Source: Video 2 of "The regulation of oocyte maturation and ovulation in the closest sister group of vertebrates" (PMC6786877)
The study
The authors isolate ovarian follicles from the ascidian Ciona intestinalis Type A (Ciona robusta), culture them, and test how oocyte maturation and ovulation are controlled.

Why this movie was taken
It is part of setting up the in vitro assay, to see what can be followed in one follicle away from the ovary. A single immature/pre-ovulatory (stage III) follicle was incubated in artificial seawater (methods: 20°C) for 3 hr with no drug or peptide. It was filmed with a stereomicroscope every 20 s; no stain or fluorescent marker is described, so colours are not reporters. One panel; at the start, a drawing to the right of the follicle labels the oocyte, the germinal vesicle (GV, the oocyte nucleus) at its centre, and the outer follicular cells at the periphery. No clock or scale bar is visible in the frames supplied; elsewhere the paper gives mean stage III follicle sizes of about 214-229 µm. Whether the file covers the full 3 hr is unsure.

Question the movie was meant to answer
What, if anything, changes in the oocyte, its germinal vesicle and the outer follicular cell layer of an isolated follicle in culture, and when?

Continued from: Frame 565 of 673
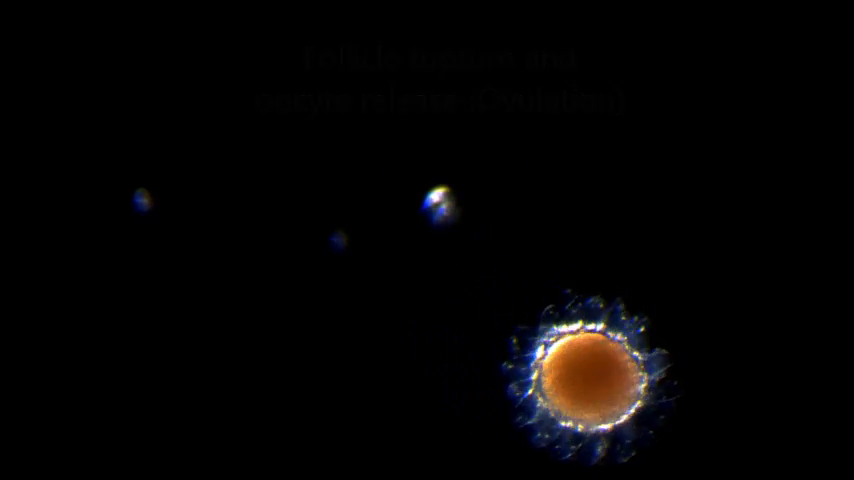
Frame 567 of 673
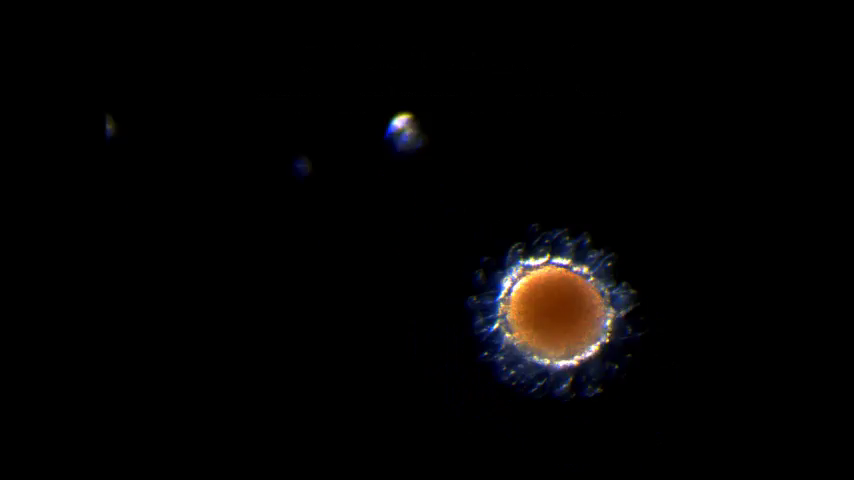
The ovulated egg shows no new step of maturation or ovulation. The large shift here is the field of view being moved, because the shed outer layer and the loose particles jump by the same amount in the same direction. Once that is subtracted, the egg has gained only about a tenth of its diameter on the emptied layer in roughly 40 s (at 20 s per frame), continuing the passive slide.

With the whole egg in view, inner follicular cells project all around it, including on the side that was partly cut off. Opening of the outer layer therefore left this covering essentially complete, so the follicle seems to have come apart between the two cell layers. That fits inner cells anchored to the vitelline coat, with only the outer layer's attachment lost.

The oocyte remains dense and slightly oval. A granular band beneath the bright border, possibly test cells, looks a little broader on one side, probably from a slight tilt. The emptied outer layer stays compact.

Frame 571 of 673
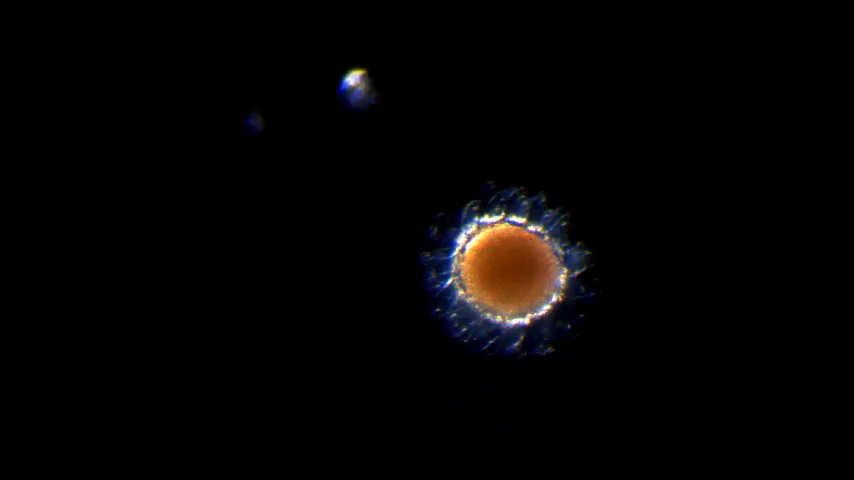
The ovulated egg has not visibly changed over this roughly 80 s (at 20 s per frame). The field has been moved again, and the egg, the emptied outer layer and the nearby particle all shift together. Once that is subtracted, the egg gains no measurable distance on the outer layer, so its slide has paused. The pause fits the stop-start movement expected of weak currents or slipping on the dish, with nothing in the egg driving it.

The inner follicular cells keep nearly the same pattern of projections, and the oocyte keeps its size, slightly oval outline and dense, contained cytoplasm. Small differences in brightness along the border and the granular band beneath it are no more than a slight tilt would give. The egg is probably waiting at or near metaphase I, but its meiotic stage cannot be seen. The shed outer layer stays compact, with no sign of further collapse.

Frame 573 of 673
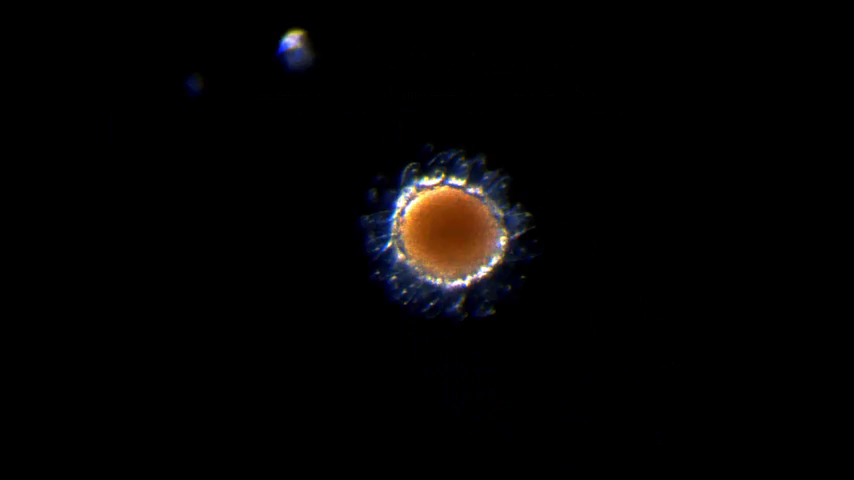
The ovulated egg has not visibly changed over this roughly 40 s (at 20 s per frame). The egg, the emptied outer layer and the small loose particle all shift together by the same amount, so the field has been moved again and the egg's slide stays paused relative to its shed layer. That is now about 2 min without measurable travel, which suggests nothing in the egg or its follicular cells is steadily propelling it.

The inner follicular cells hold the same pattern of projections through the move, and the oocyte remains slightly oval, dense and contained, with no new shape change or leakage. The outer layer's bright patch looks a little different but its size does not, so this more likely reflects the altered lighting angle after the move than further contraction. Whether the egg has reached metaphase I still cannot be seen.

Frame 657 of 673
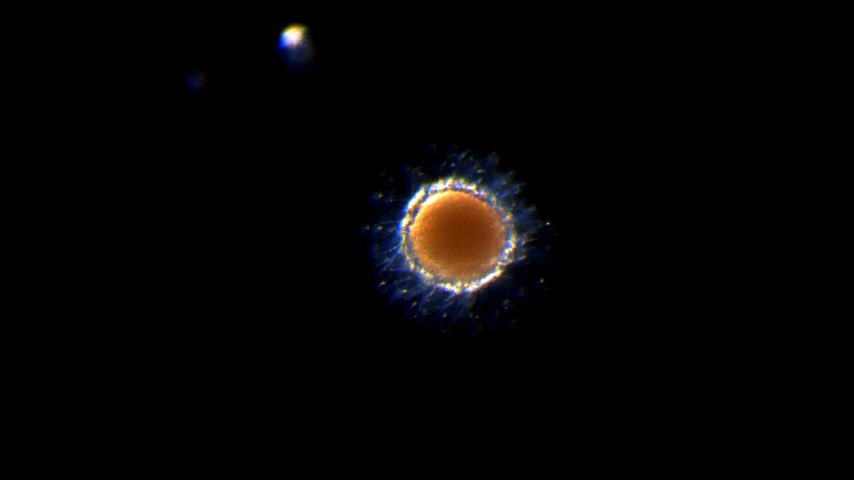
The ovulated egg stays essentially unchanged over about 28 min (at 20 s per frame), a quiet, intact cell inside its coats. Its outline remains slightly oval, about 5-6% longer than wide throughout, and its visible area falls by only about 2%. The granular band beneath the beaded border becomes easier to trace on some sides, but as it broadens there it narrows on another, and its average width does not change. That pattern fits a small tilt or a focus change better than a perivitelline space opening all round, so this movie does not show test cells loosening from the oocyte.

The inner follicular cells keep their reach around the egg, although some hooked projections give way to finer, dimmer, straighter ones with bright tips. They may be relaxing after release from the outer layer, but a slow roll would also change their outlines.

The egg drifts about a sixth of its diameter further from the shed layer, which stays compact. The oocyte remains dense and contained. Its meiotic stage remains unseen.

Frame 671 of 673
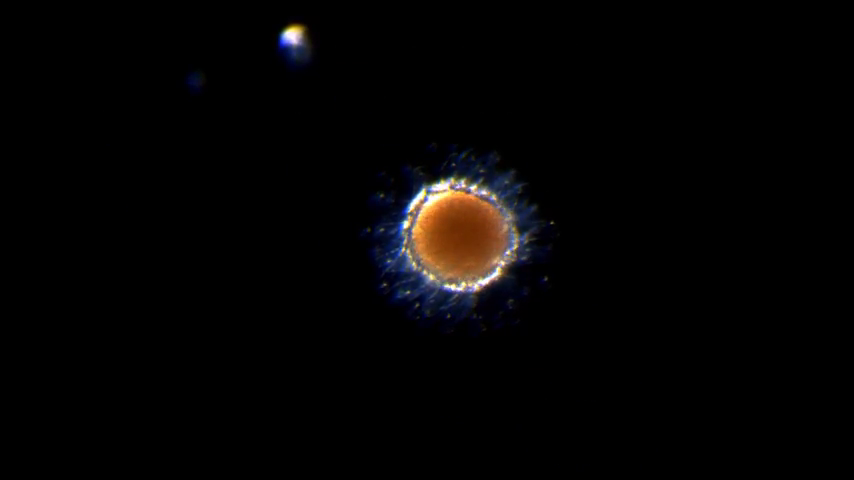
The ovulated egg has reached a quiet end state, with no further visible step. Over about 4.7 min (at 20 s per frame), the oocyte keeps its size and slightly oval outline, and the granular band beneath the beaded border keeps its average width; small differences along one side are no more than a slight tilt would give. The inner follicular cells keep their radiating pattern, and they and the egg creep only a few hundredths of an egg diameter from the unchanged outer layer.

The oocyte stays dense and contained, probably held at metaphase I as ascidian eggs are until fertilization (PMC9917126), though that stage cannot be seen. In this follicle, with no drug or peptide added, most of the GV's contrast was lost about 45 min before cells first emerged through the outer layer, and its last trace roughly 25-35 min before. That order is compatible with maturation enabling ovulation, but one untreated follicle cannot show that one causes the other.

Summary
The follicle is an oocyte wrapped in somatic layers, and it matured and then ovulated with no drug or peptide added. Times assume 20 s per frame, counted from about frame 168, when running footage seems to begin dissolving in; time since isolation is unknown.

The germinal vesicle (GV), seen as a paler central area, had mostly faded by about 38 min (frame 283), and its last trace was gone by about 50-60 min. In other work on Ciona, MEK-ERK signalling in the oocyte activates MPF to drive maturation and raises a metalloproteinase needed for ovulation (PMC8936170).

The oocyte tapered toward one pole of a still closed outer follicular layer, and cells emerged there at about 82 min (near frame 415). The egg lengthened to nearly 1.7 times its width, bulged out, sprang round with a brief backward jump, and slipped out at about 108-109 min (frames 491-495), while the outer layer collapsed into a small pouch. A clear gap followed at about 114 min. Metalloproteinases probably weakened the layer, and recoil or contraction expelled the egg.

Afterwards the egg drifted passively to the end at about 168 min, keeping its size, slightly oval shape and radiating inner follicular cells.

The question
The movie answers clearly for this one follicle's visible changes, but only partly for timing and mechanism. The GV breaks down first (mostly over frames 205-283, last trace gone by about 345). Cells emerge through the outer follicular layer about 45 min after most of the GV contrast is lost (near frame 415), and the egg slips out at frames 491-495, separating by 515. The oocyte deforms during passage and then rounds, while the outer layer shrinks to a compact remnant.

The isolated follicle therefore needs no signal added during culture, although it may have been committed before isolation. Absolute timing depends on the frame interval and the held opening frames. One follicle cannot show that maturation causes ovulation, and neither kinases, proteases nor meiotic stage are visible. In the authors' Video 4, a follicle given a MEK inhibitor keeps its pale centre and stays closed while its control does both steps, which ties them to the same pathway.

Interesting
1. The outer layer behaves like a sheet under tension: the egg springs round within about 40 s and jumps back before shooting out, and the layer collapses to less than half the egg's width. I am fairly sure of tension, but unsure whether it is elastic or contractile. Laser cuts before and after GV breakdown, with and without myosin inhibition, would test this.

2. The follicle opens at one pole, and the oocyte tapers there before a gap is visible. The layer may have a preset or locally digested weak spot, but confidence is low: in Video 4 the control oocyte is angular for hours before release, and the MEK-inhibited oocyte is angular too without ever ovulating. Mapping rupture sites against the oocyte axis, with in situ metalloproteinase activity imaging, would help.

3. The delay between the two steps is not fixed. Here it is about 45 min, whereas the untreated early stage III follicle in Video 4 takes roughly 8 hr from GV loss to release, judged at its stated 5 min per frame. The maturing oocyte may start the process while the follicular cells' readiness sets when the layer gives way; this is a guess from two follicles. Timing both steps in many follicles of known stage, with metalloproteinase expression measured, would test it.

